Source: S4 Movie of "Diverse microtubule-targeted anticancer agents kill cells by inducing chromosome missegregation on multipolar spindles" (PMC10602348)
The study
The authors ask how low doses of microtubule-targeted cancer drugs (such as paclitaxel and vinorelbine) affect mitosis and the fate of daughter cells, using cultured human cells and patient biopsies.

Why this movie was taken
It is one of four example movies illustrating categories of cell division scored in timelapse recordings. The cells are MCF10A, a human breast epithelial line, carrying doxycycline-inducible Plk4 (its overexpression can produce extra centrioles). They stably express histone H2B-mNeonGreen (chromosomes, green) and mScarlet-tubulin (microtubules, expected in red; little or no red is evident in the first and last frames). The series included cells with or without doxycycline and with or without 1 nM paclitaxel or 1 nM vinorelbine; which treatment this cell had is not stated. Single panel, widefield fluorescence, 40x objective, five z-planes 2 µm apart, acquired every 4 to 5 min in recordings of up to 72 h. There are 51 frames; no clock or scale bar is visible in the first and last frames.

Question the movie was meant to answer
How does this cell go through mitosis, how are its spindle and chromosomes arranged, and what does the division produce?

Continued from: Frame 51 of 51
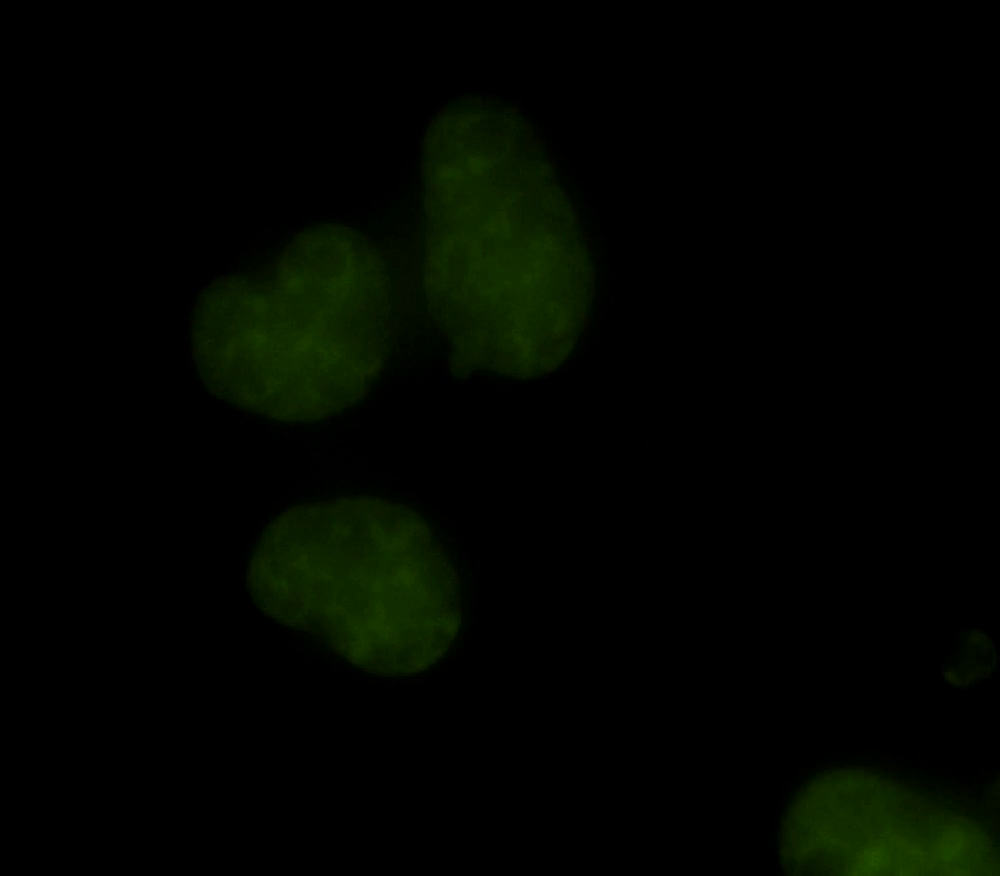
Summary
A dividing cell normally builds two spindle poles and holds back sister separation until kinetochores attach. This MCF10A cell instead entered mitosis with several tubulin foci, and its nuclear envelope probably broke down just before frame 6 (20-25 min into the movie). By frame 8, microtubules formed at least four poles and the chromosomes gathered between them. By frame 13, about 28-35 min after breakdown, two neighbouring poles had converged into one, probably by motor-driven clustering; this pole stayed broad and did not separate again. The resulting tripolar spindle held a Y-shaped plate and rotated by about 30°.

The arms loosened together at frame 19, and at frame 20 (56-70 min after breakdown) the chromosomes split into three sets, as expected once separase cuts cohesin. The companion bipolar division took about four intervals (16-20 min) from breakdown to anaphase, so this cell was delayed roughly three-fold, as is known for multipolar mitoses (PMC2289843). The cytoplasm drew in between the sets while the spindle disassembled. From frame 22 the chromatin decondensed into three separate nuclei, which expanded and partly rounded. They remained separate to the end, 180-225 min after breakdown.

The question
The movie answers most of the question. It clearly shows a multipolar division: four poles in frames 8-11, reduction to three by frame 13, a Y-shaped plate in frames 15-18, three-way anaphase in frames 20-21, and three nuclei from frame 24 to frame 51. The H2B signal divides about 40:32:28 in early telophase, against 49:51 in the companion bipolar division, so inheritance is unequal and aneuploidy likely, although chromosomes cannot be counted. Three daughter cells are the likeliest product. Furrows indent in frames 20-21, visible tubulin is confined to a sharply bounded body around one set in frame 22, and the nuclei never join. The companion movies show two poles throughout with two daughters, multipolar reduced to bipolar with two daughters, and multipolar throughout with two daughters, which leaves three or more daughters as the natural fourth category; that is an inference. No membrane marker shows that every furrow completed. Centrioles are unlabelled and the treatment is unstated, so neither the origin of the extra poles nor a drug effect can be established.

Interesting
1. The pole made by convergence faced the long, dense bar of the plate, and its set probably became the compact bar, with about 40% of the H2B and a nucleus covering 38% of the final nuclear area. Spindle geometry could explain this. If each pole collects half of its two flanking arms, the set facing both dense arms must be largest, and the loose arm would hold only about a fifth of the chromosomes. Clustered poles may therefore bias inheritance of chromosomes and perhaps centrosomes. Confidence is moderate; centrin imaging and single-cell sequencing of the daughters would test it.

2. Nearly all visible tubulin stayed with the bar-shaped set from frame 21 to frame 28, while the other two lost theirs almost at once; in the bipolar companion both daughters kept a cap for several frames. The bar's daughter may have stayed rounded and thick for longer, or inherited more microtubule-nucleating material. Confidence is low, because dim tubulin is invisible here. Imaging γ-tubulin with a membrane marker would decide, and would also settle the number of daughters.

3. The horseshoe's bend and the ragged set's notch persist to frame 51, so anaphase geometry leaves a lasting nuclear shape. I am confident of this for about two hours. The later stub is probably a bleb, perhaps at a weak lamina. Lamin and emerin imaging, plus a cGAS or NLS rupture reporter, would test envelope integrity.

